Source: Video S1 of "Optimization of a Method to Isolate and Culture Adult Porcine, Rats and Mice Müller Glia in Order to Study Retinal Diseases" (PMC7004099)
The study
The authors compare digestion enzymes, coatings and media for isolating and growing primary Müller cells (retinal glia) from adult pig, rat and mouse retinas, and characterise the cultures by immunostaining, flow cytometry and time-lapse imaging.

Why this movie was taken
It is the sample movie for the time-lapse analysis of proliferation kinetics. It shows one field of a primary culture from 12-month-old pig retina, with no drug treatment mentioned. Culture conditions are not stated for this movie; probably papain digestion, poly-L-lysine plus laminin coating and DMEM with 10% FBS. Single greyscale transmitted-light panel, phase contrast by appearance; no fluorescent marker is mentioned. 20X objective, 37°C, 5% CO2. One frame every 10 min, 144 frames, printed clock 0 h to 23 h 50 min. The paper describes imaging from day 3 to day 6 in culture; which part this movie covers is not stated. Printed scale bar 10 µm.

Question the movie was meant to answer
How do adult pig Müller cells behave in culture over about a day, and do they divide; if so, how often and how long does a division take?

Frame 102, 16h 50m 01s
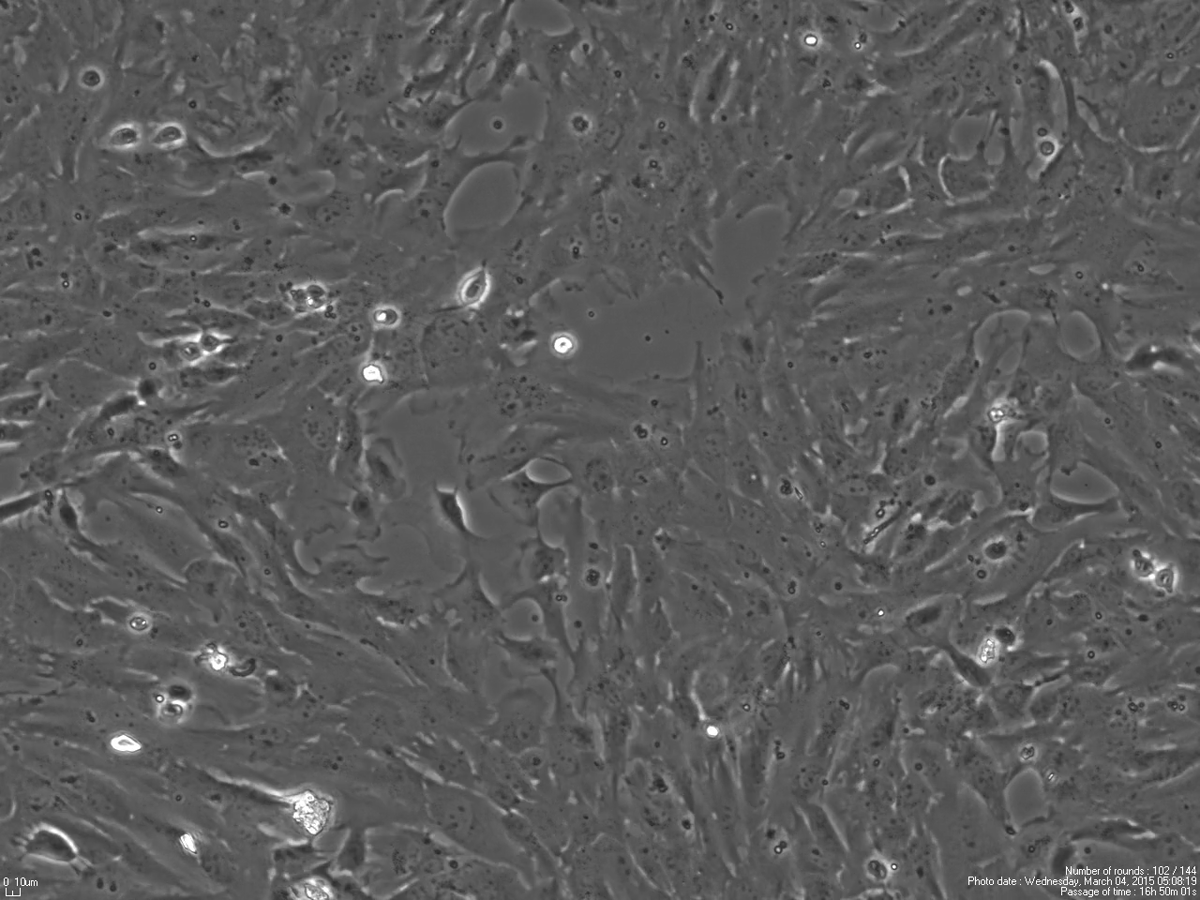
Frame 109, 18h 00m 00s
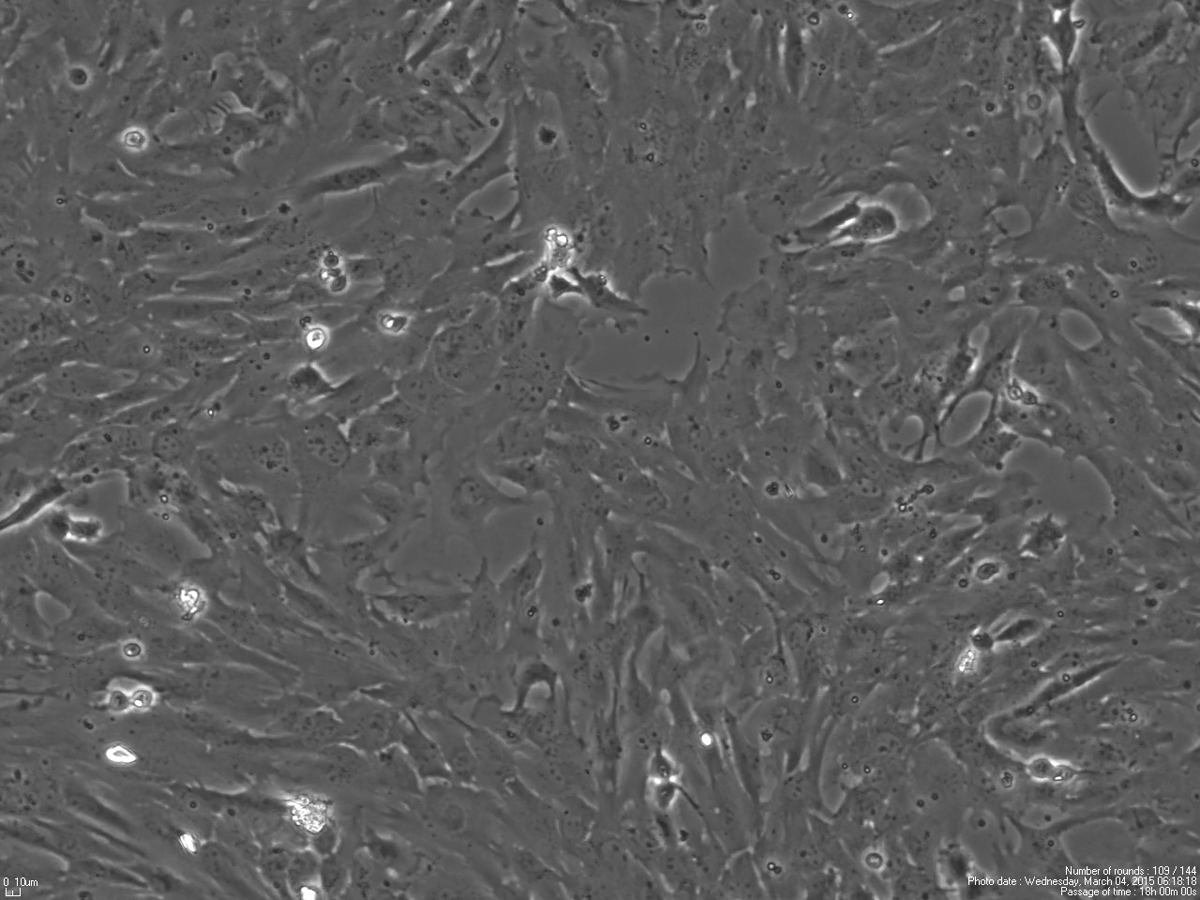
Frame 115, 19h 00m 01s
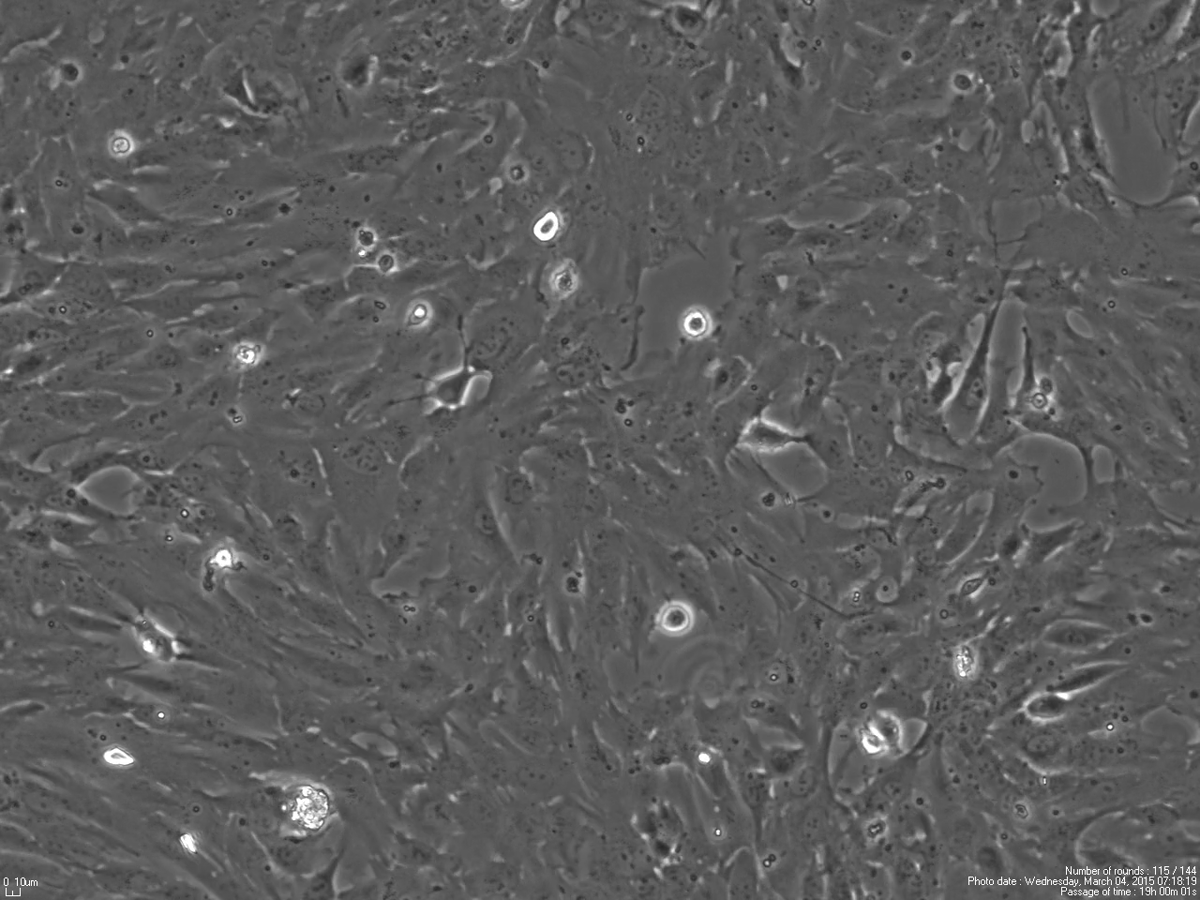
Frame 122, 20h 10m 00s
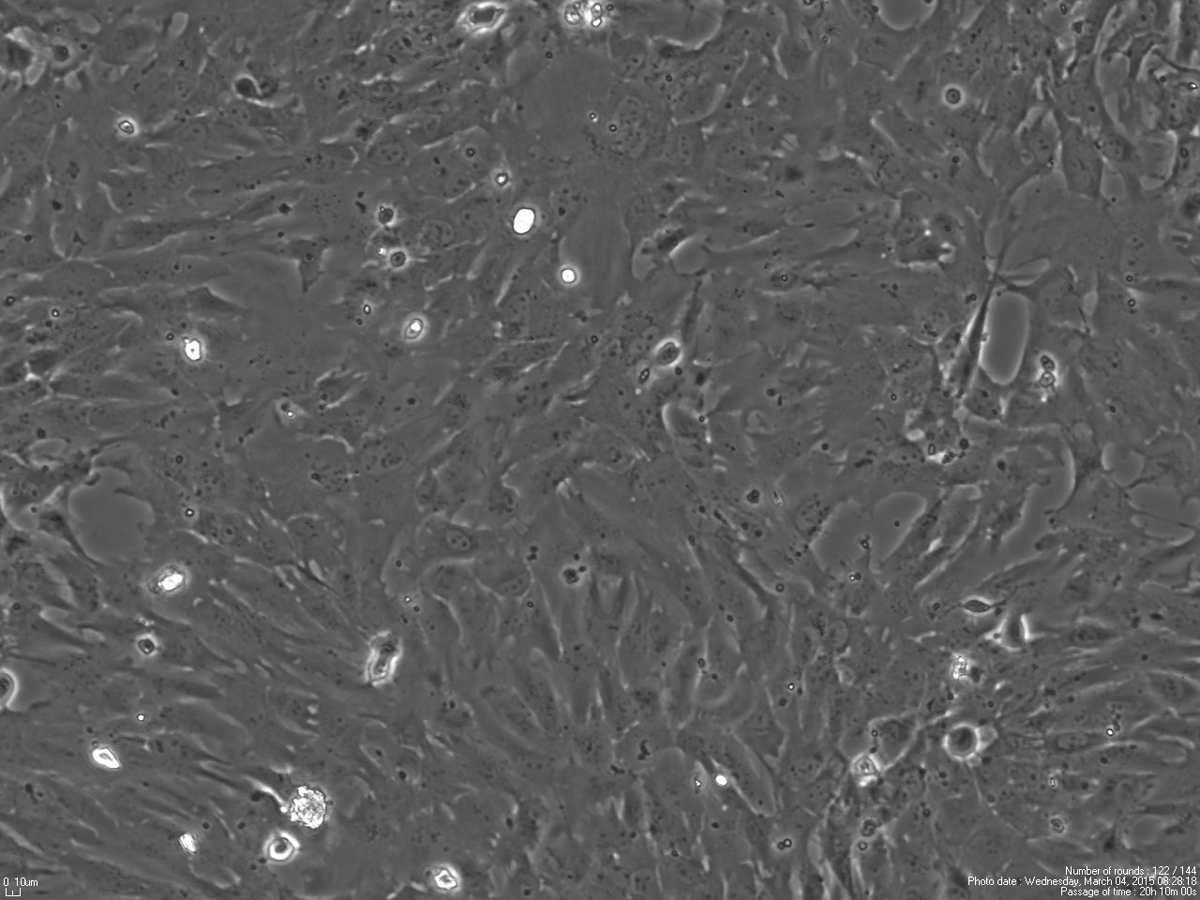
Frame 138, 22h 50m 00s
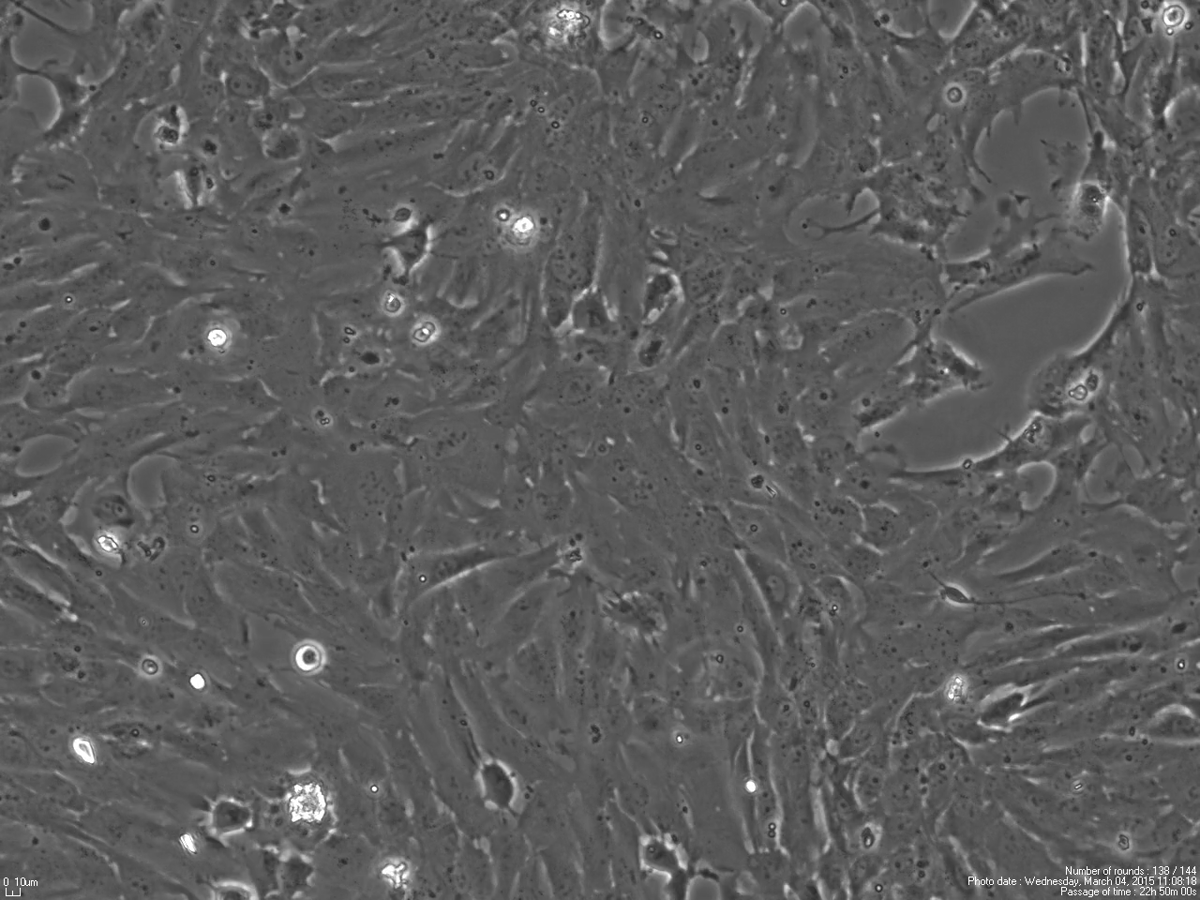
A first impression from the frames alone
The tear has visible precursors: contracted cells, a transient upper-right opening, then a taut fan of cells hours before it runs away. Seen in frames: bright contracted cells gather in this part of the right-hand sheet at about 16h20. A space opens and closes at the upper right around 17h40-18h20. By 19h00 a fan of long, parallel, bright-edged cells stands close to where the slit lies at 19h40, and the slit grows into the large tear from 20h40. The notes describe the tear and the openings separately, not as one history. Inference: tension may concentrate in one patch over hours and move between weak contacts until one fails, so the failure site might be predictable. Established knowledge: contractile, weakly cohesive sheets can rupture under their own tension.

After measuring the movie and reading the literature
Glial sheet tear grows by merging small holes
In one nearly confluent layer of pig retinal glia, the one large tear grew as at least four separately visible openings ran together; stretched cells bordered the first of them for about two hours beforehand, but similar structures mostly stood where nothing tore.

There is one tear in one field, and no force, cutting or drug test, so cause is untested throughout.

The first reader proposed that the tear was foretold by contracted cells at 16h20, a transient upper-right opening, then a taut fan. The events exist, but the history joining them is only partly supported.

The f99 patch is a short-lived ladder of stretched or rounding cells about 125 µm from the later slit, just outside the final tear outline, beside persistent debris. The upper-right opening appears at f106-107 beside a dividing cell and refills by about f119-124. It is not where the tear began, though the tear had engulfed its site by f143. The fan is genuine, at the 97th-99th percentile of local anisotropy at f112-121, but the slit opens at f108-109 together with those cells, which form its left wall.

The tear itself can be followed. At f122-123 a second hole opens at the fan's apex. At f124-125 the long strand lets go, and by f126 the two holes are one. An upper lobe joins at f130-133 and a lower-left hole at f138: four openings, three merges. Smooth open area reaches 48,140 px² at f143.

Is the site predictable? Evidence is mixed. Over the future tear area the fan score is average before f107, then at the 90th and 89th percentiles of shifted outlines at f107-122, so there is a local signal about two hours ahead. Divergence gives no exceptional warning (30th-84th percentile), though it detects the running tear (99th); at the slit point convergence is weak. Of 13 places with the strongest anisotropy up to f125, one started the tear, one was later engulfed and 11 stayed outside it; some of those are edge or isolated-cell hits, so the control is rough. The strongest stood beside left-sheet holes that partly refilled.

I also tested mitotic rounding. Five of seven hand-listed holes had a division nearby against 41% of random points (p = 0.11), and 39 divisions show no significant opening around them.

The source paper's matched text and Figure 9 treat only division timing. Holes spanned by strained cells that tear off are already described in smooth muscle sheets. What remains is a new cell type and a tear growing by three seen merges: a new case of a known kind.

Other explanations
(a) Fan and earlier events are true precursors of a predictable site: ~15%. For: fan over the future tear at the 90th percentile; second hole at the fan's apex; upper-right site later engulfed. Against: upper-right hole had refilled; f99 ladder lies outside the outline; before f107 the fan score is average; strain is unremarkable; the strongest entry of all (f109, left edge) stands beside holes that partly refilled over hours.

(b) Mitotic rounding opens the holes generally: ~7%. For: 5 of 7 hand-listed holes had a division within 100 px and 6 frames, against 41% of random points, but binomial p = 0.11; divisions visibly adjoin the upper-right hole, slit, one left hole and the tear margin. Against: averaged over 39 divisions, open area at 30-60 px rises only to z = +0.9. The list was hand-picked and the detector also counts lamellae, so a small effect remains possible.

(c) Imaging, focus or stage artefact: below 3%.

(d) Ordinary migration away from the gap without tension: ~10%. Strand detachment argues against it but does not exclude it.

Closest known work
Nearest, PMC10008632 (opened by keyword), smooth muscle cell sheets: same, time-lapse of a contractile sheet that spontaneously opens a hole, still spanned by highly strained cells that then tear off, modelled as viscoelastic fracture and dewetting. Different: smooth muscle, ends in 3D clusters; merging of separately opened holes was not in the passages returned.

PMC13469578 (opened by keyword), model of spontaneous holes in MDCK-like monolayers: same, transient versus persistent holes. Different: simulation, strain rate peaks before nucleation (not seen here); it notes that division is not necessary for holes in mitomycin-treated monolayers.

PMC11525174 (opened by keyword), suspended epithelial monolayers: same, cracks follow junctions and cells are very elongated where cracks start. Different: imposed stretch, no substrate.

PMC8478414 (abstract only): fibroblast contractility, no tear. One search found no tearing of a cultured Müller sheet. Left as new: the cell type, and 3 merges of separate openings followed within one tear.

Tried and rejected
Three hole segmentations failed and a hole-birth detector gave 187 births, mostly lamellae, so no hole-rate statistic is claimed. First mitosis detector too loose (656 hits), replaced by 51 divisions checked by eye. Mitosis as a general cause: not supported. Strain or convergence before the tear: nothing exceptional, only weak convergence at the slit point. 'Precursor events lie elsewhere' was my first reading and is narrowed: the upper-right site and the f99 debris lie inside the final tear outline. Drift or splice: excluded.

